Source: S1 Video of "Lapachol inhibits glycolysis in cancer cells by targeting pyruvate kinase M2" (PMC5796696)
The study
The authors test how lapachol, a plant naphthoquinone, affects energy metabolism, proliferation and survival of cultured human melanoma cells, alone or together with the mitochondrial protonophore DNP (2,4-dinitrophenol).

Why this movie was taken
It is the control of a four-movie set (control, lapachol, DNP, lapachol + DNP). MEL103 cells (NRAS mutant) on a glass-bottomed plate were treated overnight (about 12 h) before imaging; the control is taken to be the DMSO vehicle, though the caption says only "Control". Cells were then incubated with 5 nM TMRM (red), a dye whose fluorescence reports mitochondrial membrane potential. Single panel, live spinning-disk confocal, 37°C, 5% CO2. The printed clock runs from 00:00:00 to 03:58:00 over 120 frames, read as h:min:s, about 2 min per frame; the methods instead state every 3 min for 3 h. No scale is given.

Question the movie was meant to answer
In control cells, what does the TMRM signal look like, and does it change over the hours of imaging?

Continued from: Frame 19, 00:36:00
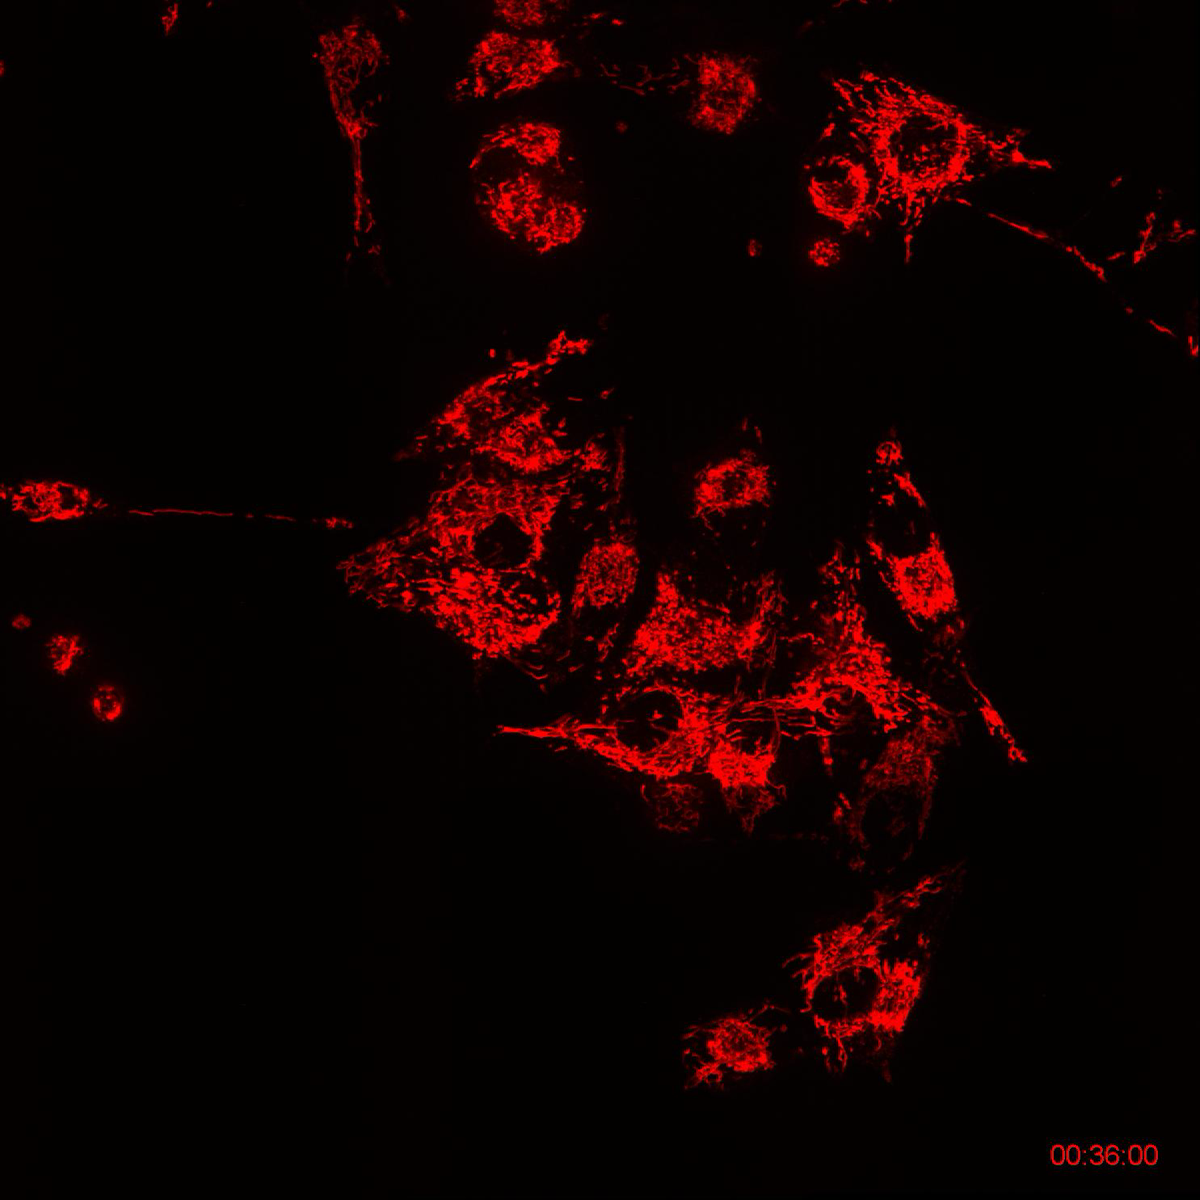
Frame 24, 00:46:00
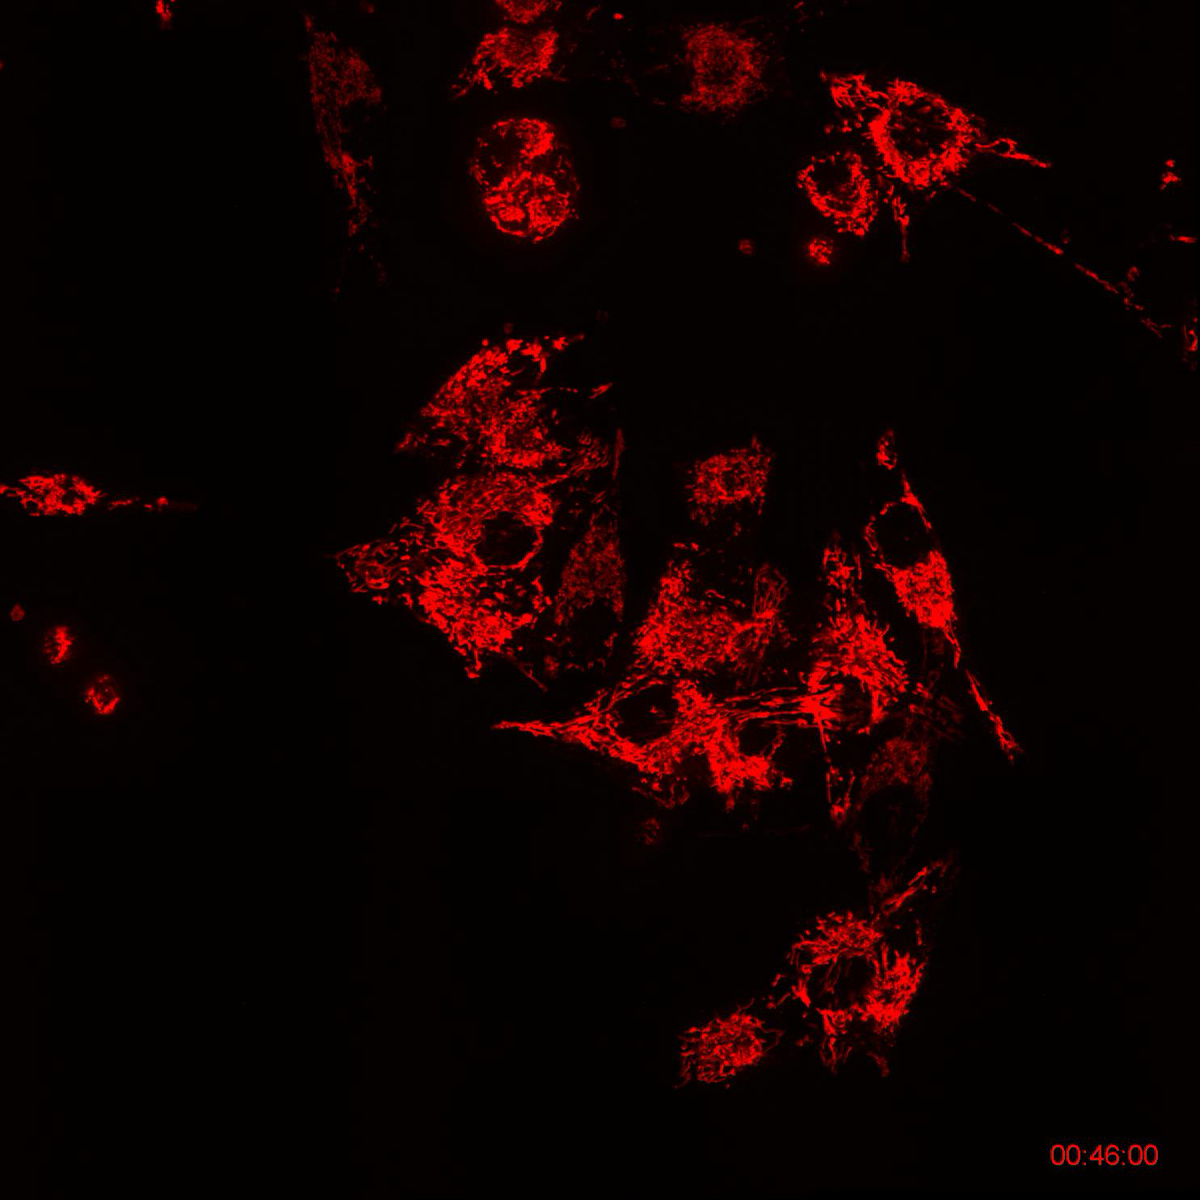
The melanoma cells keep most of their mitochondria energised while one process empties and a compact cell spreads. The isolated cell draws mitochondria out of the process that it had kept occupied since the start: the line is still long at 40 min, breaks into pieces by 42 min and shortens to bright remnants near the body by 46 min. Loss from the far end inward, within about six minutes, favours retraction or transport toward the nucleus over voltage loss in place.

The oval cell beside the large central cell elongates from about 40 min, exposing a dark nucleus as its mitochondria thin into a dimmer network. Flattening spreads the same organelles over more area, but this cell's summed signal also falls by about a quarter from 36 min, so some dye is probably being lost or is leaving the optical section. The upper-left spindle cell and the lower-right cell lose summed signal too, while a cell at the top edge dims only slightly. A modest voltage drop is possible but not shown. Between two cluster cells, mitochondria persist as parallel strands, probably along microtubules.

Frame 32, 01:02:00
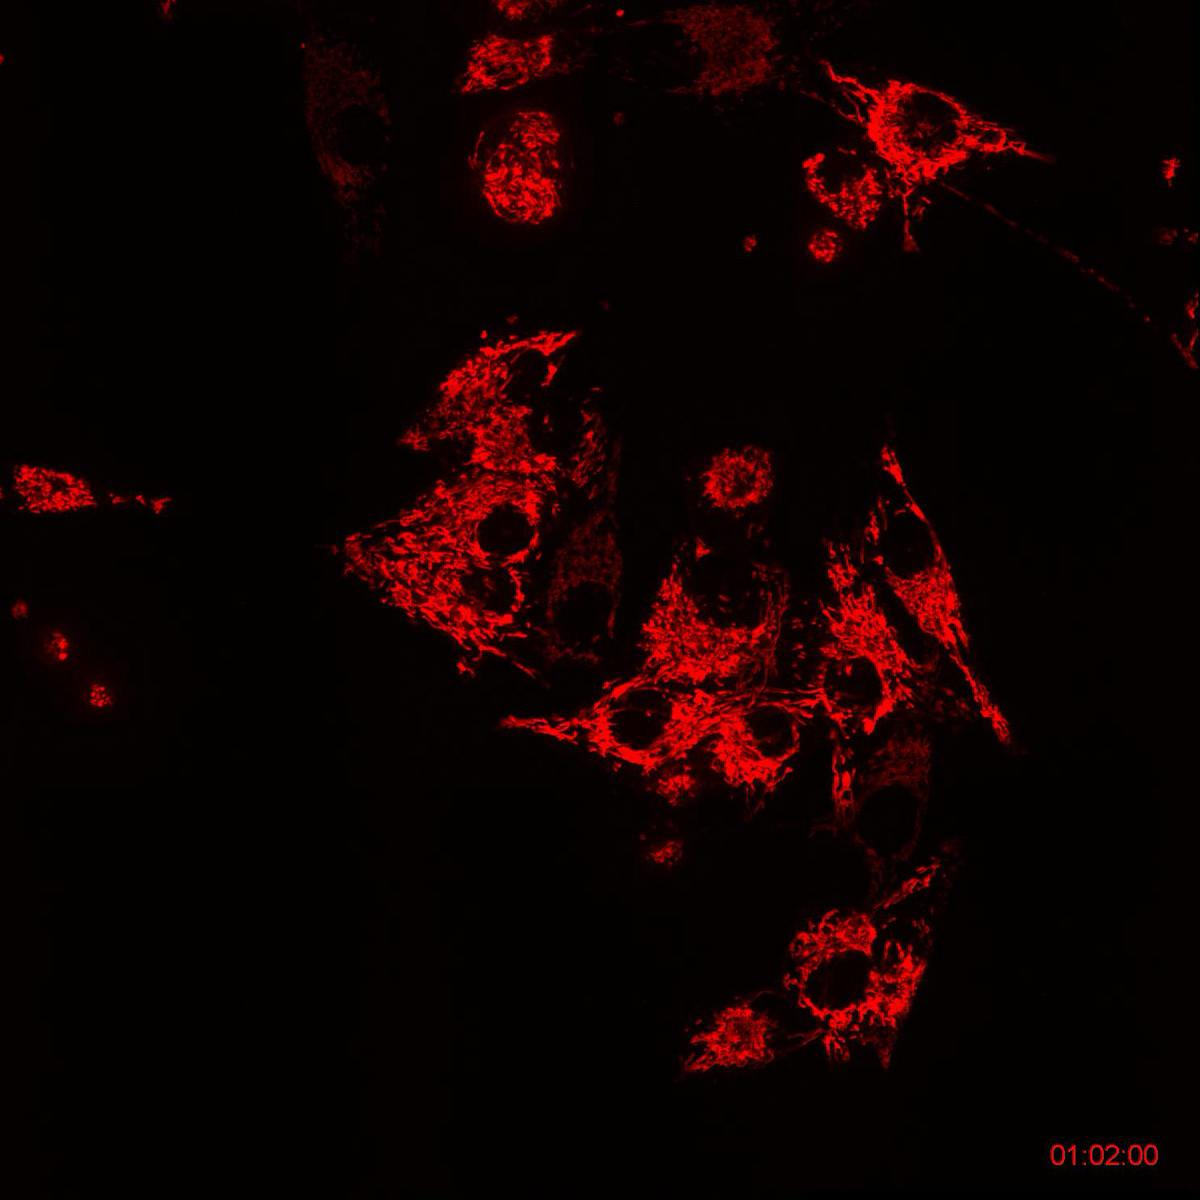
Most melanoma cells keep their mitochondria energised past one hour, but a few are diverging. The oval cell stays dim with its nucleus exposed, and the upper-left spindle cell and the top-edge cell fade further, while immediate neighbours remain bright. The upper-left cell loses about 40% of its summed signal in these 16 minutes without covering more area, so thinning alone does not explain it. The difference between neighbours argues against a field-wide loss of dye or bleaching alone. Lower mitochondrial or plasma-membrane voltage, or dye efflux, could each explain it; none of the cells shows abrupt depolarisation.

The triangular cell becomes polarised: a dark, probably nuclear, space opens on its upper side, leaving mitochondria packed below and a few long strands alongside. In the large central mass, a second dark nucleus is clear from 52 min. It lies where the compact neighbour already showed a dark space at about half an hour, so it most likely belongs to that neighbour. Because several nuclei sharpen together, focus probably contributes.

The long process of the upper-right branched cell loses signal gradually while its body stays bright, through mitochondrial departure, local voltage loss or defocus. The isolated cell's withdrawal stalls, leaving a detached clump in its process.

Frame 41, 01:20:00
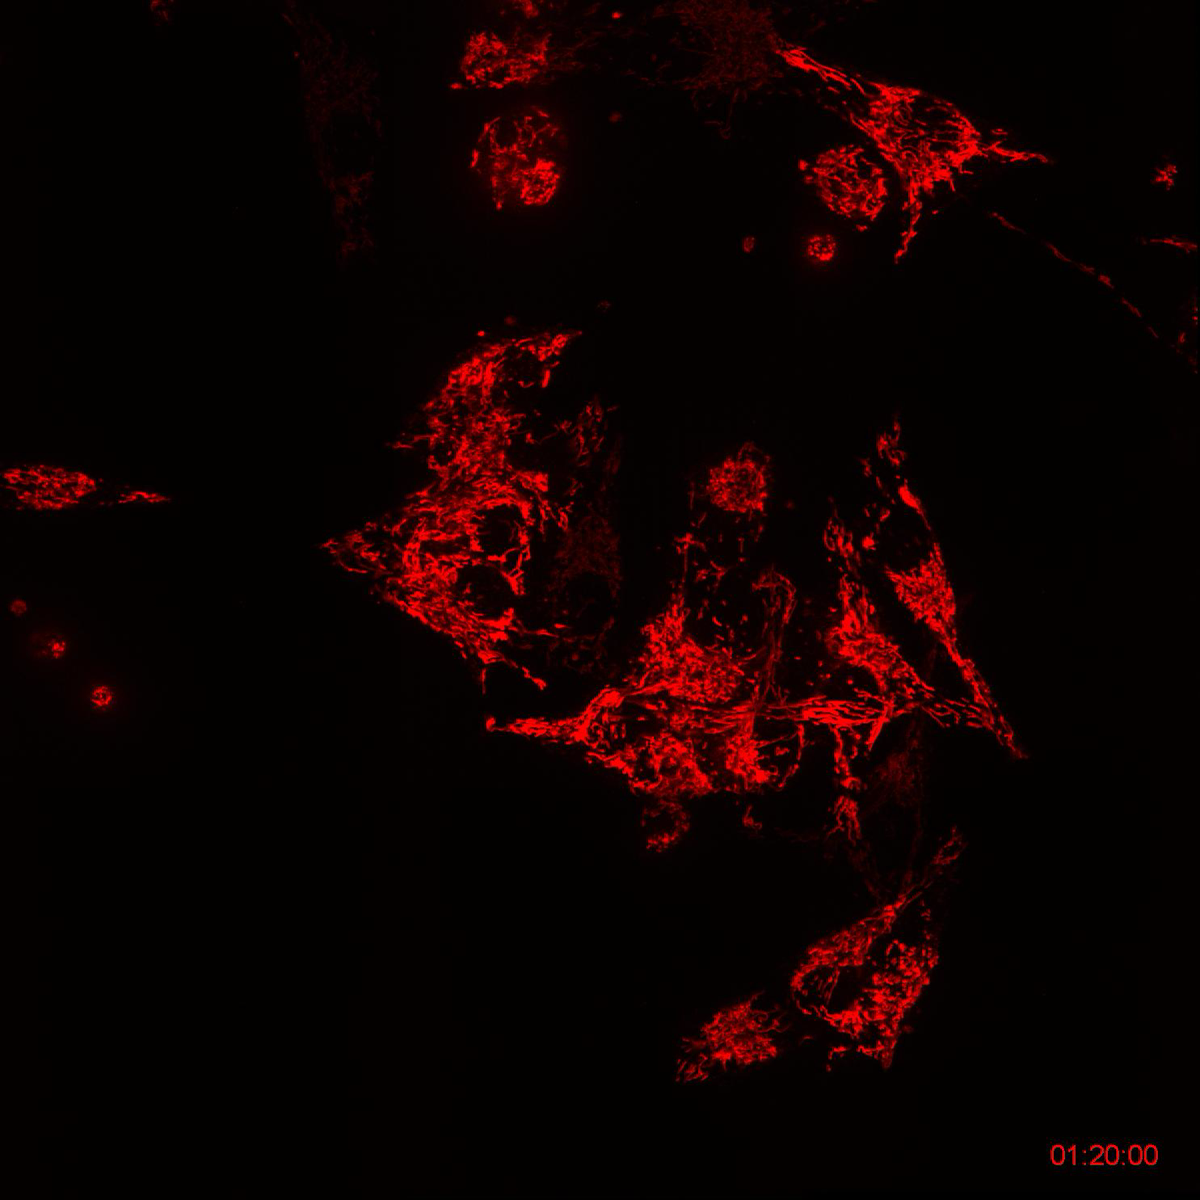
Most melanoma cells still hold mitochondrial voltage, and those at the base of the cluster organise their mitochondria into long parallel files. From about 68 min, strands bridging the two lower cells lengthen, and by 72-76 min a band runs from the left-hand process to the spindle cell's lower end. Transport along bundled microtubules in overlapping processes would explain this. The files do not show that cells share mitochondria, because cell borders are unlabelled. The strands beside the triangular cell's nucleus brighten and curl into a hook.

Mitochondria also appear across previously dark nuclei in the lower cells and the upper-right branched cell. Organelles inside nuclei are implausible; the optical section probably now passes above or below them, so some of the apparent alignment may be newly exposed.

The upper-left and top-edge cells fade further, losing about 40% and a quarter of their signal since 01:02, slowly and without abrupt collapse, while neighbours stay bright. The oval cell is levelling off, and the lower-right cell is hard to judge because a neighbour's process crosses it. Sustained decline makes gradual voltage or dye loss more plausible than a change of shape.

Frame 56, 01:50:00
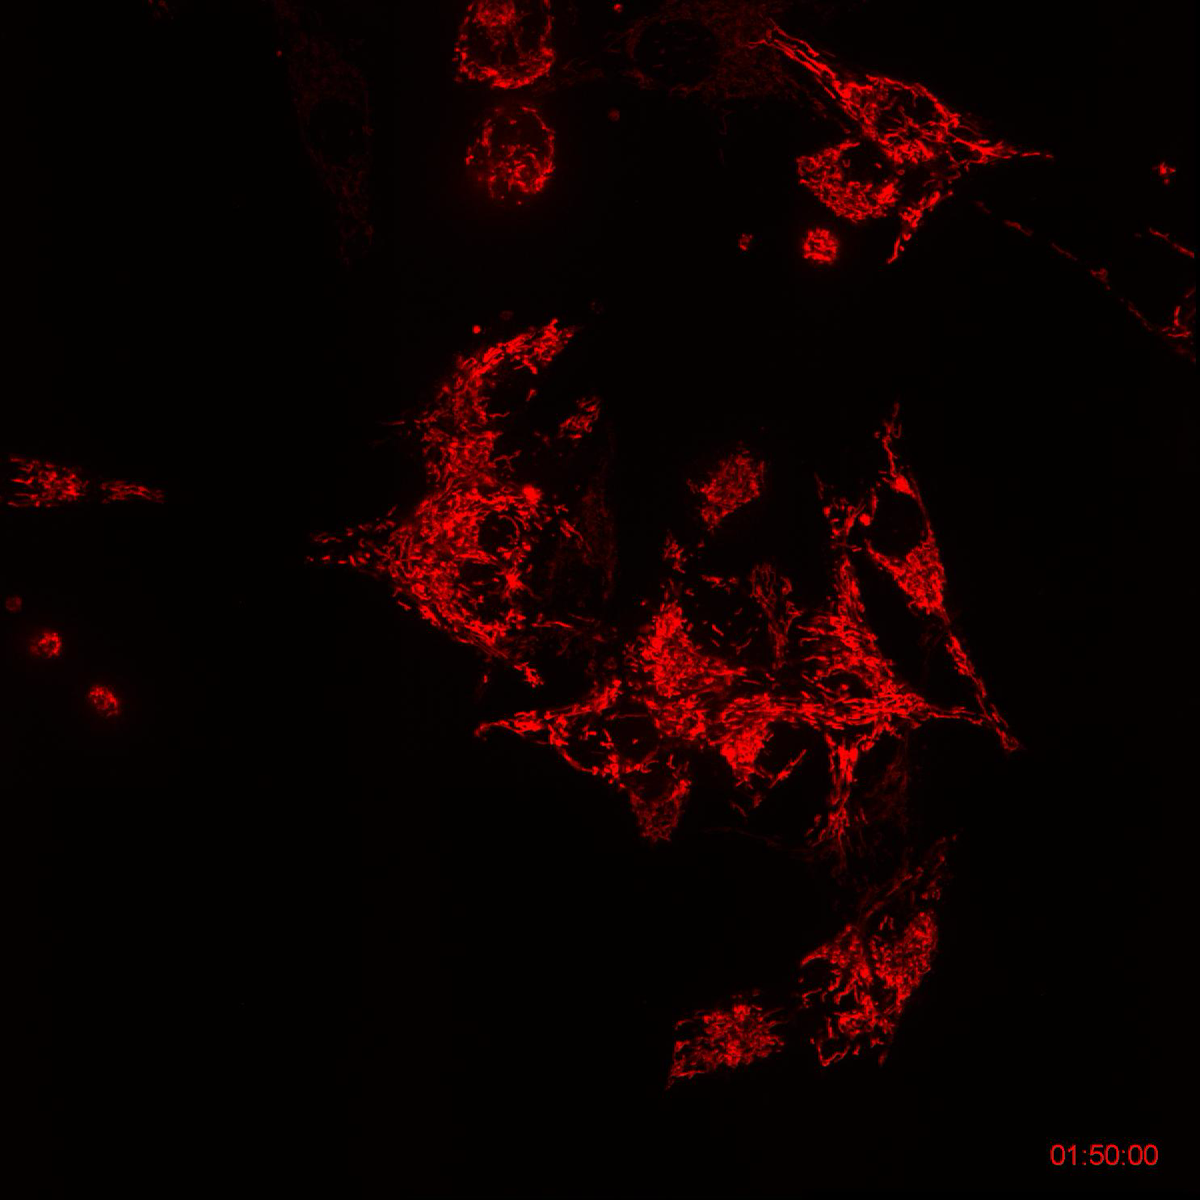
The melanoma cells keep rebuilding their mitochondrial layout, and most remain energised near two hours. At the cluster base, mitochondria thin progressively around the left-hand cell's nucleus until, by 01:44-01:50, mainly a rim outlines a large dark area. Beside the spindle cell, a dark, probably nuclear, space opens from about 01:36 and strands fan around it. Spreading or nuclear movement could do both. Nuclei also reappear in the upper-right branched cell, so focus probably contributes. The long band persists, but its files are shorter and less parallel, and the hook beside the triangular cell's nucleus straightens by 01:30, then frays: these alignments are being remodelled.

The round cell touching the upper-right branched cell becomes angular and broader while staying bright, consistent with attachment and flattening.

The oval, upper-left and top-edge cells do not recover, but their fading has nearly stopped. The top-edge cell shows a distinct nucleus, a sharp network around it and thin files of mitochondria reaching toward the neighbouring round cells, so defocus is a weak explanation and the cell is still structured. Lower voltage or dye efflux remain possible, without sudden collapse.

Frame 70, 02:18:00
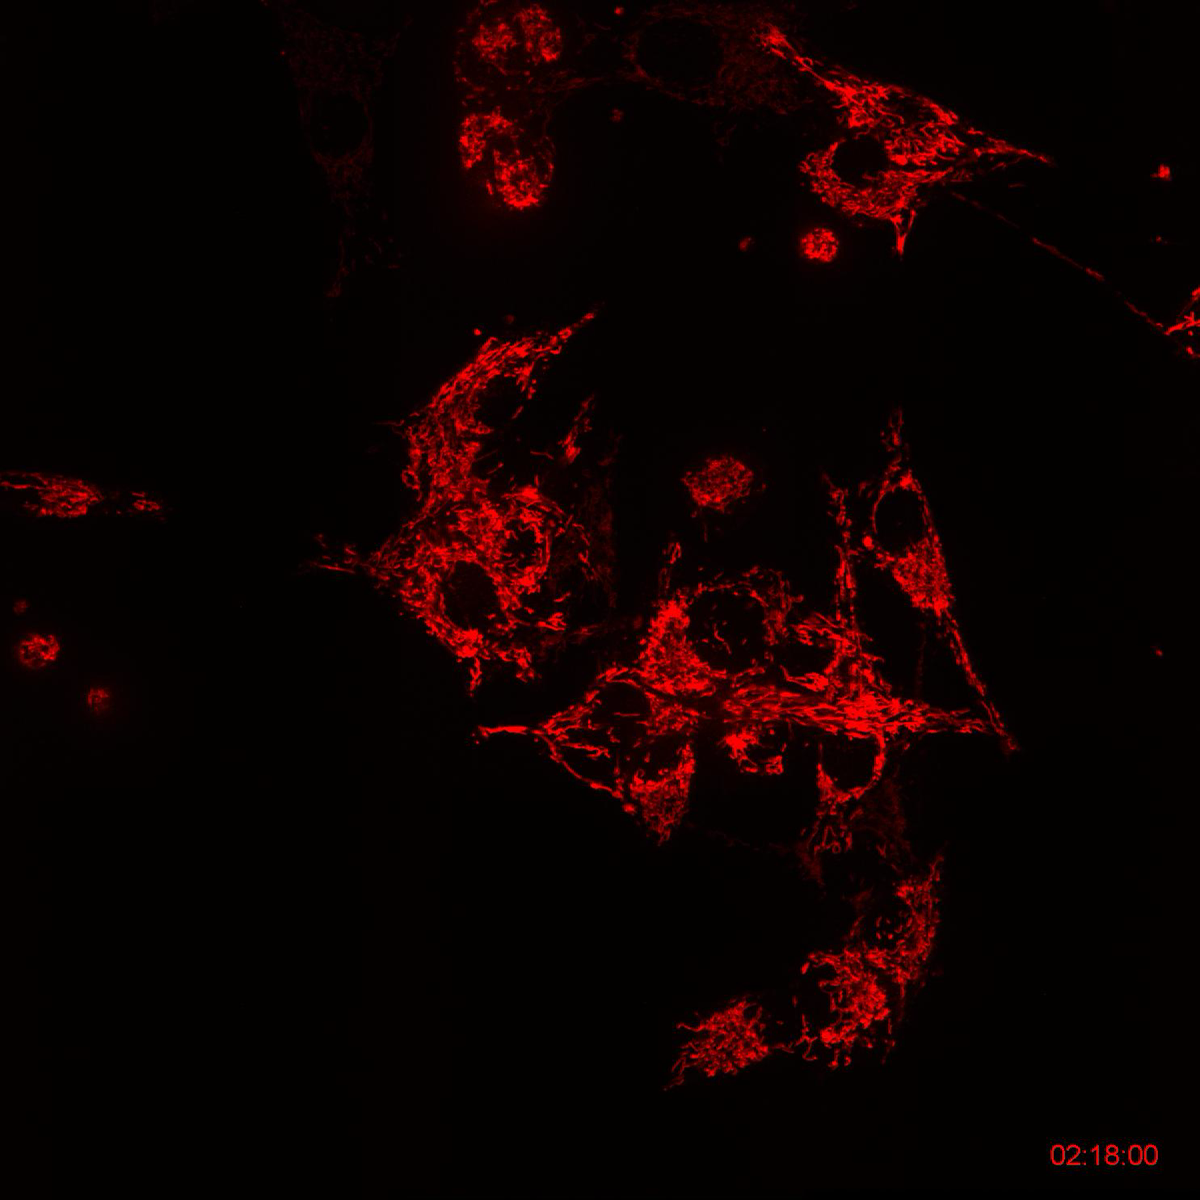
Most melanoma cells keep their mitochondrial voltage past two hours while mitochondria reorganise around nuclei and along the cluster base. The triangular cell packs its mitochondria into a crescent on one side of a round, probably nuclear, space, with a thin rim of them closing around the rest by 02:00. At the base, the long band becomes denser and more parallel from about 02:00 and lasts to 02:18, so its earlier fraying was not a lasting breakdown. Persistent microtubule tracks probably guide this realignment.

In the lower of the two round cells near the top edge, the ring fills in around 02:04-02:08, then resolves into two bright masses by 02:14-02:18. Nuclear indentation, cell-shape change or early division could do this; without a DNA marker, division is not shown.

Nuclei are clearer in the large central mass and elsewhere, so focus contributes. The faint cells stay faint but show no obvious further loss, favouring a stable low signal over continuing collapse.

